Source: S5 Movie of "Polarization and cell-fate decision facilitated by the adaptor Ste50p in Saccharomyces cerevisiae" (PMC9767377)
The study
The authors treat Saccharomyces cerevisiae with mating pheromone (α-factor), which can make cells grow a pointed mating projection called a shmoo. They follow single cells by time-lapse microscopy to see where the pheromone-pathway adaptor Ste50p is and how its level relates to cell shape. The strain lacks its own STE50 and BAR1 genes and carries GFP-tagged STE50 under its natural promoter on a low-copy plasmid.

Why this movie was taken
It is one of several single-cell examples used to follow Ste50p during the pheromone response. The left panel appears to be the Ste50p-GFP fluorescence (white, brighter where there is more protein) and the right panel the DIC image of the same cell. The paper gives 10 min intervals for these time-lapses, but no clock or scale bar is printed here, and the dose (2 µM in most of the time-lapses) and start time are not stated for this movie. The file has only 4 frames, about 3 of them distinct.

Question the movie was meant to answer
Where in the cell is Ste50p-GFP, does its distribution change over time, and how does it relate to the cell's outline?

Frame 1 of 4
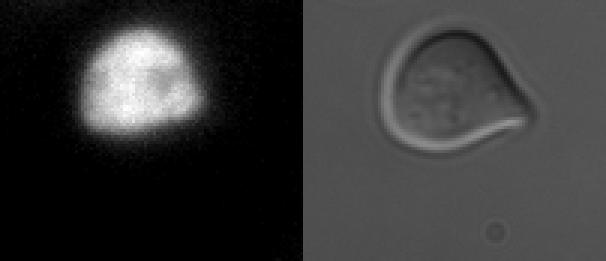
This is a single *MAT*a yeast cell already well into its pheromone response: it has no bud, and one side tapers to a point, an early shmoo, so polarised growth began before this frame. From other work, α-factor binds the receptor Ste2p and frees Gβγ, which recruits the scaffold Ste5p and helps set up local Cdc42p activity. Cdc42p activates the kinase Ste20p, which switches on the cascade Ste11p, Ste7p, then Fus3p/Kss1p. The cell then arrests in G1, induces mating genes and directs actin-guided secretion to one site. Ste50p binds Ste11p through its SAM domain and Cdc42p through its RA domain, helping bring Ste11p to the membrane where Ste20p can act on it. Without Bar1p, the cell cannot degrade α-factor this way, so the stimulus should persist.

Here the tagged protein is the cell's only Ste50p. It fills most of the cytoplasm and extends into the base of the projection, with no clear membrane rim or cap at the tip; a small membrane pool could be hidden by this bright, blurred cytoplasmic signal. A dimmer area near the projection probably marks a vacuole excluding the protein. The question now is whether Ste50p redistributes or changes in level as the projection grows.

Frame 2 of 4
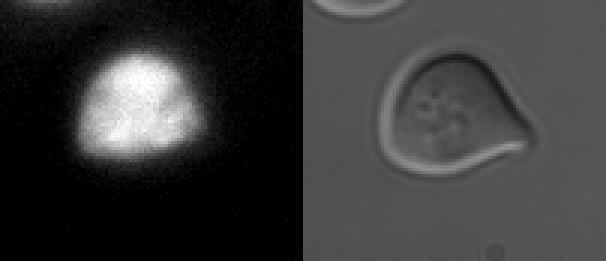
The cell keeps its first projection but now adds surface elsewhere: the rounded flank at the far side has moved outward by about 2% of cell length, in both DIC and Ste50p-GFP, while the projection tip and the wall beside it hold position to well under 1%. Growth over what is probably one 10 min interval is therefore local to that flank and not general swelling. The cell stays bud-free, consistent with a maintained pheromone response, and secretion has probably begun to shift away from the first tip.

Ste50p-GFP remains mostly cytoplasmic, with no patch resolved at the advancing flank or at the old tip. The narrow tip holds little cytoplasm, so its fading signal alone does not show exclusion. A small Cdc42p-bound pool could be hidden at either place.

Inside, the dim gap beside the projection becomes less distinct, brighter areas shift, and the granules look sharper in DIC. The vacuole and other organelles probably moved, displacing cytoplasm, but a slight focus change could do the same, so this is not evidence of Ste50p recruitment. Overall brightness shows no clear change.

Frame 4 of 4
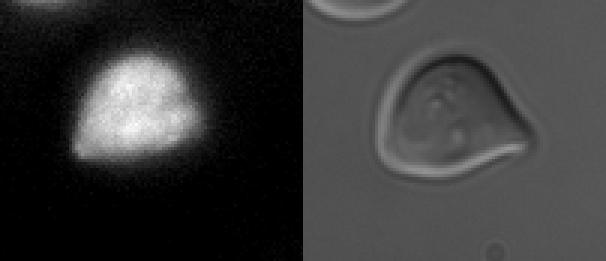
The cell is now building a second polarity site on the far flank, about 130° around its outline from the first projection. In frame 3 a compact Ste50p-GFP patch sits at the cortex there, about 40% brighter than the rim beside it, and the flank has moved out by roughly another 2% of cell length. By frame 4 the flank has sharpened into a corner, and a fainter patch lies at its point, displaced along the cortex by nearly a tenth of the cell length toward the underside. The first projection has not measurably lengthened and shows no patch.

The enrichment appears in two successive frames and exceeds the cytoplasm just behind it, so it is not simply cytoplasm filling a narrowing corner. Either one patch slid along the cortex or one site dissolved and another formed nearby; the sampling cannot tell. In other work, the yeast polarity site moves around the cortex with erratic assembly and disassembly before settling (PMC10569529). Ste50p probably joins it through its RA domain, bringing Ste11p near Ste20p. The flank was already advancing one frame before a patch was resolved, so the patch accompanies growth and sharpening but is not shown to start them.

Most Ste50p stays cytoplasmic. The interior is about 5% dimmer in frame 4, which could be bleaching or focus rather than protein loss.

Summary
In a yeast cell exposed to α-factor, Gβγ and Cdc42p mark a cortical site for growth. There Ste50p is thought to link Ste11p to Cdc42p, so that Ste20p can start the MAP kinase cascade. No clock is printed. All four images are distinct; at the stated 10 min interval they span about 30 min.

In frame 1 (0 min) the bud-free cell already has a pointed projection, and Ste50p-GFP fills the cytoplasm without a visible tip cap. By frame 2 (probably about 10 min) the first tip is stationary, but the far flank has begun to move outward, by about 2% of cell length, with no patch resolved there. In frame 3 (probably about 20 min) a compact Ste50p-GFP patch appears at that flank's cortex as it advances further. By frame 4 (probably about 30 min) the flank is a corner with a fainter patch at its point, shifted along the cortex. The cell is probably starting a second projection. The movie ends before that corner becomes a shmoo.

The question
The movie answers this partly. Ste50p-GFP is mostly cytoplasmic throughout and, at this resolution, shows no continuous membrane rim. Its distribution does change: a cortical patch, absent from frames 1 and 2, appears in frame 3 about 40% brighter than the neighbouring rim, then is fainter and displaced by nearly a tenth of the cell length in frame 4. It sits where the outline is advancing and later points, while the older tip lacks one in every frame.

The flank's outward movement is measurable one frame before the patch is resolved, and the sharp corner comes with or after it. A weaker earlier pool could be hidden by cytoplasmic signal, so this order does not show that growth precedes recruitment. Total level shows no convincing trend; it is steady through frame 3 and about 5% lower in frame 4, which could be bleaching or focus, and the brightest cytoplasm in frame 3 is clipped. One cell cannot establish a general relationship, although another cell from the same study (S4 movie) also shows a patch on a far flank that then becomes a second point.

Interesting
1. The new site forms about 130° from the first projection, not beside it, and its patch shifts along the cortex while the corner forms. The old polarity site may have been lost and a distant one chosen, perhaps at a former bud-site landmark, then wandered before settling. Confidence is moderate to high for a new site, moderate for patch movement and low for the landmark. Image Ste50p-GFP with Bem1p or a Cdc42p-GTP reporter every minute, with and without Rsr1p.

2. The first projection stays pointed without a visible Ste50p patch or measurable growth. The wall could hold this shape after signalling there has ended, so Ste50p may mark active growth and not curvature. Confidence is moderate, since a small pool could be hidden. Pulse-label new wall, use TIRF or confocal imaging, and compare an RA-domain mutant of Ste50p.

3. The dim area near the projection fills in through frame 3 and is dimmer again in frame 4, while internal granules change. The vacuole may be moving or remodelling as polarity shifts. Confidence is low because focus could explain it. Take z-stacks with FM4-64 and a nuclear marker, which would also show whether Ste50p enters the nucleus, as no clear nuclear shadow is visible.

